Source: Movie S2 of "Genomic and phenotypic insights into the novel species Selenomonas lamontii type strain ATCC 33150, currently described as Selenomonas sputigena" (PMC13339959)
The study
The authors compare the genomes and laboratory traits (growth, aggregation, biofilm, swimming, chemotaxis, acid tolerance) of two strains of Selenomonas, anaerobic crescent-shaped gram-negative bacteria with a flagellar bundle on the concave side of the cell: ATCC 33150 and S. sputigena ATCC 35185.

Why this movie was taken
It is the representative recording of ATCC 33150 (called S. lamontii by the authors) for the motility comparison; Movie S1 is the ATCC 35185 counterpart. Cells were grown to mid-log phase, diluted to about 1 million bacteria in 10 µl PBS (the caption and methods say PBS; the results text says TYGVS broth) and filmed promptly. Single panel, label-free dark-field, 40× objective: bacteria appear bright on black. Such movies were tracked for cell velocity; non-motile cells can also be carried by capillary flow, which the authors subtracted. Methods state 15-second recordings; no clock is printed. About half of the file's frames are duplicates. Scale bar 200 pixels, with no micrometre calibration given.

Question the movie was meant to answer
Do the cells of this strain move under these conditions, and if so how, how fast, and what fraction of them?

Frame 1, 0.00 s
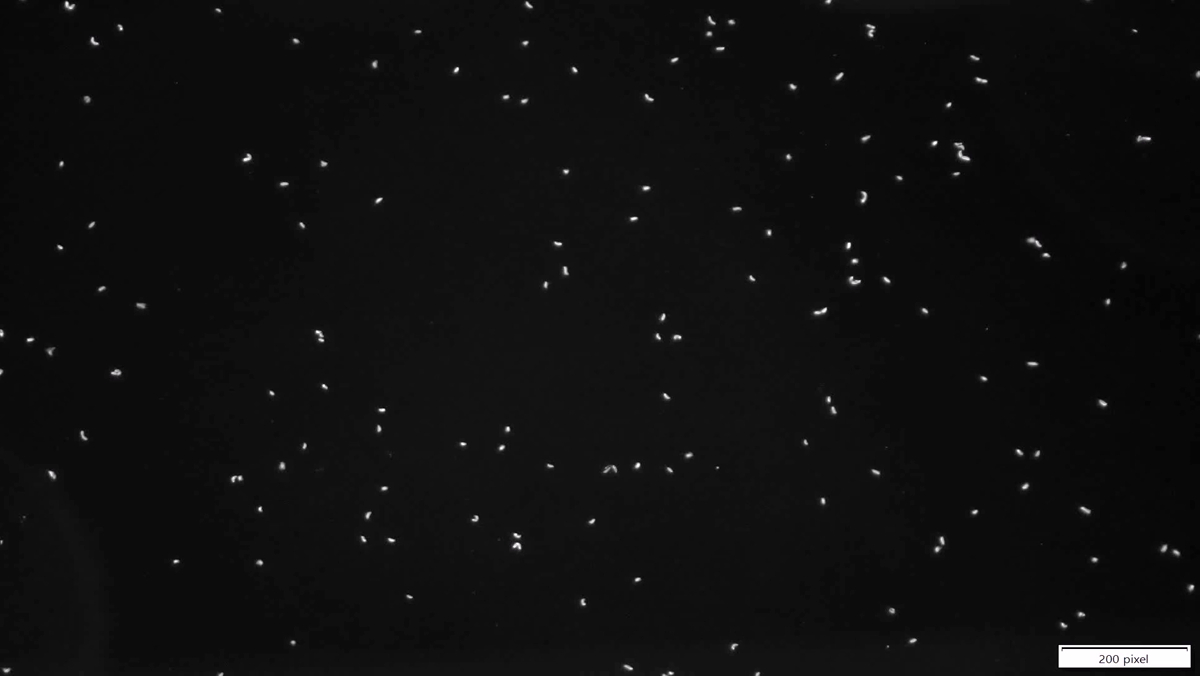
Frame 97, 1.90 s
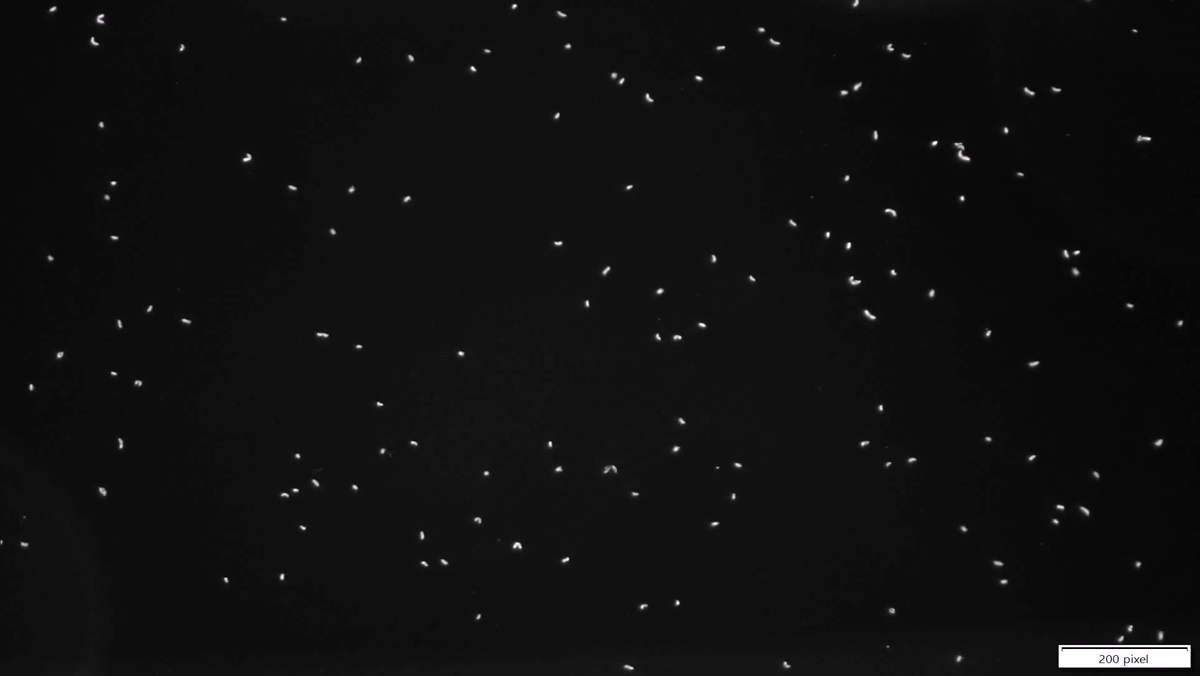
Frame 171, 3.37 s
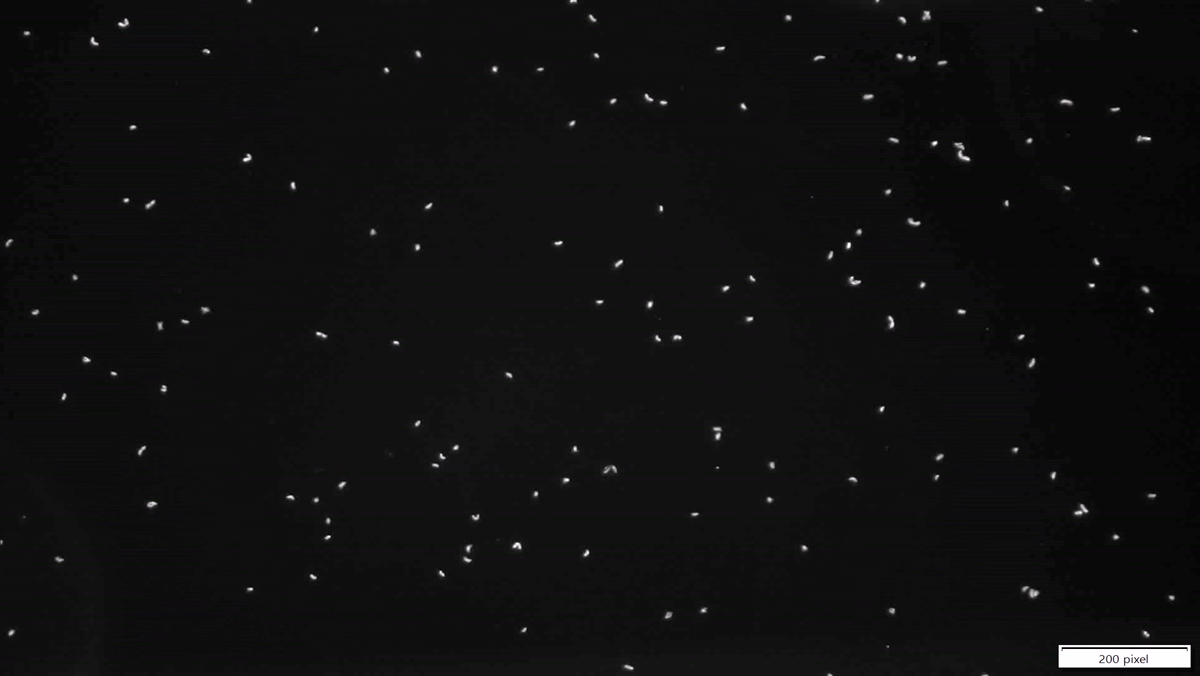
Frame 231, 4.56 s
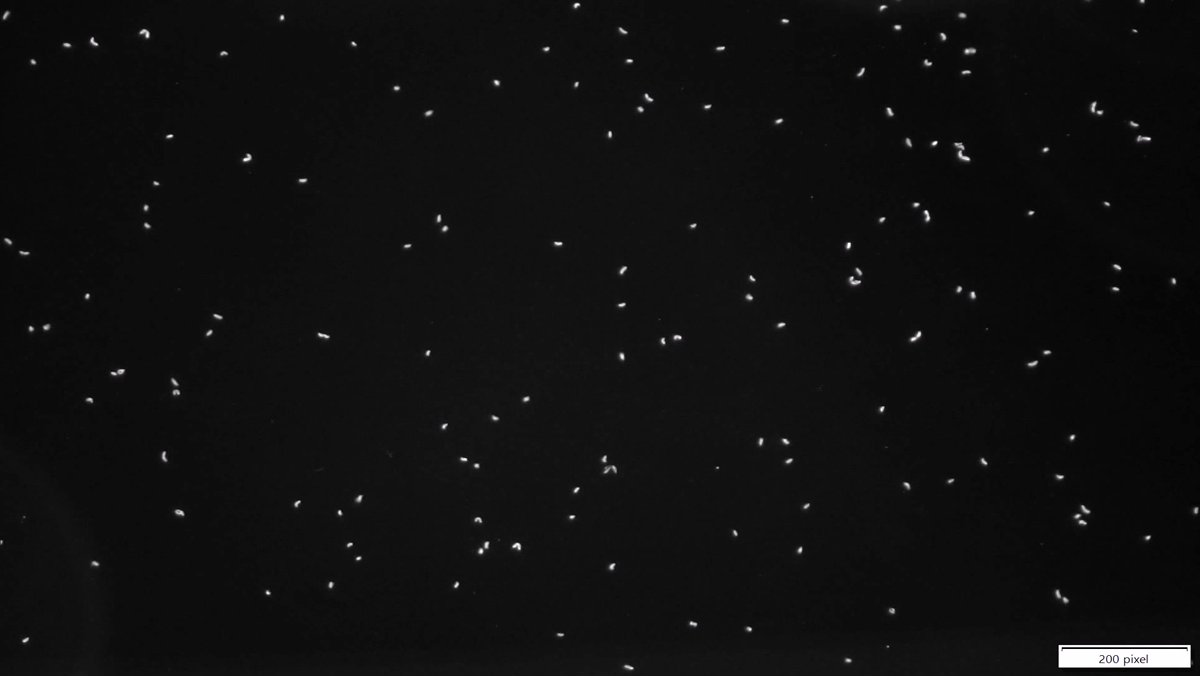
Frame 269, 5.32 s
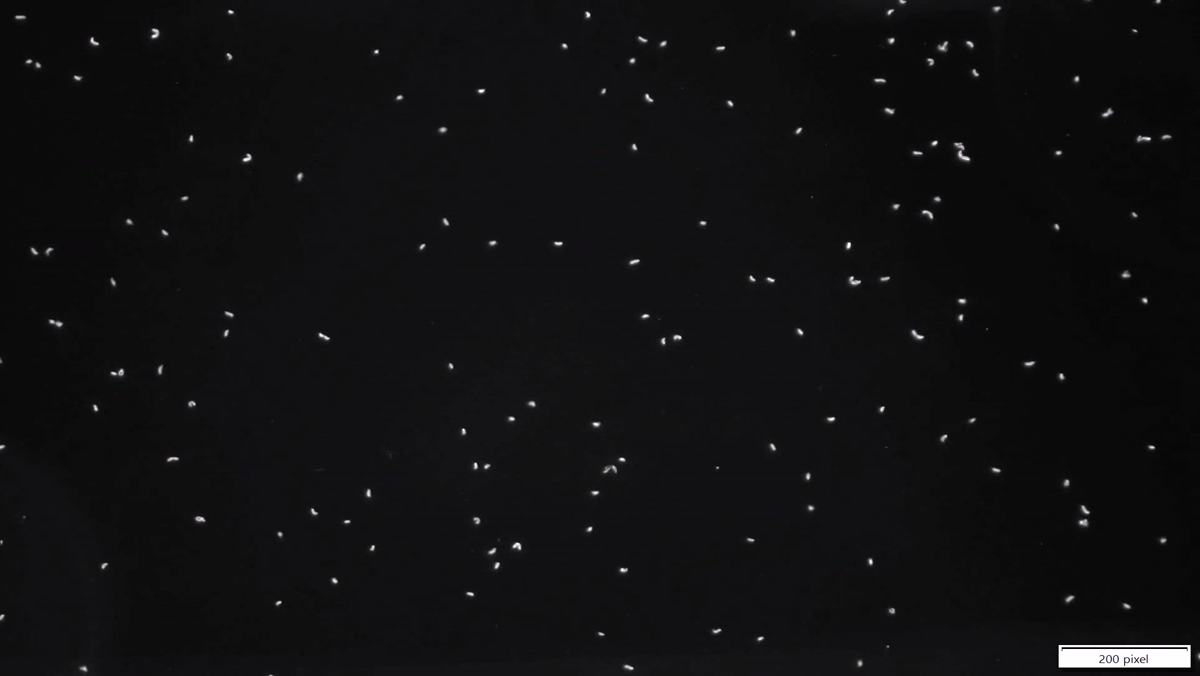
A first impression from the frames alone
Long crescents keep turning one way but hardly swim. Seen: over 15 s the upper crescent makes about nine clockwise turns and the lower about six, while both travel roughly like passengers. Turning is uneven and sometimes stops. At times the position traces a small clockwise arc. Measured earlier: a smooth drifter of similar length showed no net turning, which weakens a pure flow explanation. The C outline often stays visible while the cell turns. Inference: a bundle pointing straight along the viewing axis would spin the cell like a propeller but hide the hollow side, so the visible C points instead to off-centre thrust or wall drag acting in the image plane. These may be predivisional cells with two competing bundles, or long cells whose single bundle gives torque but poor propulsion. This could be a distinct motility state tied to cell length or cell cycle.

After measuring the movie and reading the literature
Most drifting Selenomonas cells turn clockwise on screen
In this one film two long crescent-shaped mouth bacteria really do make about nine and six clockwise turns with little net travel, but 79 of 90 measurable drifting tracks also turn clockwise whatever their length, so the spin is probably a general one-handed motion of active cells and not a special state of long ones.

The causes proposed here could not be tested: there is no flagellar label, motor inhibitor, focal height or mirror check, and no second film of this strain. What follows rests on one field.

Selenomonas carries a tuft of flagella in the hollow of its crescent. The first reader saw two long crescents that keep turning clockwise but hardly travel, and suggested a state special to long or predivisional cells.

The turning is real. Followed through every kept frame, the cells make about nine and six clockwise turns in 15 s, at three thresholds, with 3 of 31 blocks running backwards in each. 'Hardly swim' is fair but needs care: over one second they spread about as far as passengers, yet the upper lies just above all eight passengers compared and above 79% of free tracks.

The link to length fails. Of 90 usable drifting tracks, 79 are net clockwise; short cells do it as often and as fast as long ones. The excess holds for all 174 free tracks (148), for those away from the edges (54 of 59) and for distinct cells at single instants (45 of 53, 49 of 53, 49 of 54). Individually it is significant in only 20 of 90, with none significant the other way. Many short cells turn too fast for the frame rate; among the 31 tracks free of that problem 24 are clockwise, at a lower median of 0.10 turns per second. Simulation shows that fast jitter hides turning but does not create a shared sense. Eleven smooth tracks show no bias (7 of 11, none beyond 0.2 turns per second), and the drift field does not rotate.

The two crescents differ. The upper never shows its other side; the lower's projected bend changes side 42 times, as in a rolling cell, although one non-turning passenger also flips nine times. Rolling with one-handed turning is what wall drag gives. A flat spinner needs torque across the image plane, and a bundle leaving that plane would keep the C visible, so the reader's case against a propeller is not decisive. Off-centre thrust is not established (6 of 75 tracks).

In Movie S1, the other strain, 0 of 224 tracks turn faster than 0.2 per second, but those cells look attached.

The text reports velocity, not rotation; Fig 6 could not be opened. One-handed circling near walls is known in E. coli and H. pylori, and S. sputigena tumbles on hydroxyapatite. I rate this a new case of a known kind.

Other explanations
(a) Distinct state of long or predivisional cells, two competing bundles: about 5%. For: the two longest cells both turn steadily. Against: 70 of 81 short tracks turn the same way and rate does not depend on length; one long crescent (track 4) nets 0.01 turn. Septum and bundle count are untested.
(b) Off-axis or viewing-axis bundle acting as a propeller on a flat cell: about 20% for the upper cell, not exclusive of the main reading. If the bundle is perpendicular to the plane of the C, the C stays visible, so the finder's exclusion does not hold. Direct test (label) impossible here.
(c) Flow or shear: about 4%. Against: 11 smooth tracks and drift vorticity; passengers at another height cannot be excluded.
(d) Brownian turning: <1% for the pair.
(e) Unwrapping artefact: <3% for the pair; for the population, simulation gives loss of rate, not a shared sense.
(f) Brief tethering: about 5%; pauses occur but rotors travel with the stream.
Remaining few percent: unknown.

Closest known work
Nearest: PMC7834020 (opened at passages): H. pylori circles near glass, clockwise as pusher, seen from bulk. Same: a shared sense from wall drag. Differs: polar flagella, real circular paths.
PMC4438609 (opened): E. coli circles clockwise at no-slip, anticlockwise at slip surfaces; same principle, other species.
PMC6356978 (opened): model with two separate flagella, wall-bound circles in either sense or escape; nearest mechanics, no crescent, no spinning on the spot in the passages read.
PMC10202936 (opened): S. sputigena 'tumbling, multi-directional motion' while attached to hydroxyapatite; nearest organism, no handedness in the passages read.
PMC13086583 (opened): torque of E. coli turns discs clockwise near glass.
PMC7940165 (not opened, abstract): simulated elongated peritrichous cells.
Left as new: a shared turning sense in a Selenomonas strain (79 of 90 tracks, one film), and one crescent turning without rolling.

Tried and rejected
Link to length: none. In-plane flow rotation: nil. Velocity fixed to the body: 6 of 75 tracks, not established. Movie S1 as passenger control: rejected, cells attached. Track selection, edges and repeated counting of cells as cause of the clockwise excess: rejected. Aliasing as cause of the shared sense: not supported by simulation, but it makes rates of many short cells unreliable. Two bundles, septum, wall height and mirroring: not testable. Ten searches gave no paper on handed turning in Selenomonas; the Thiovulum search returned unrelated physics papers.

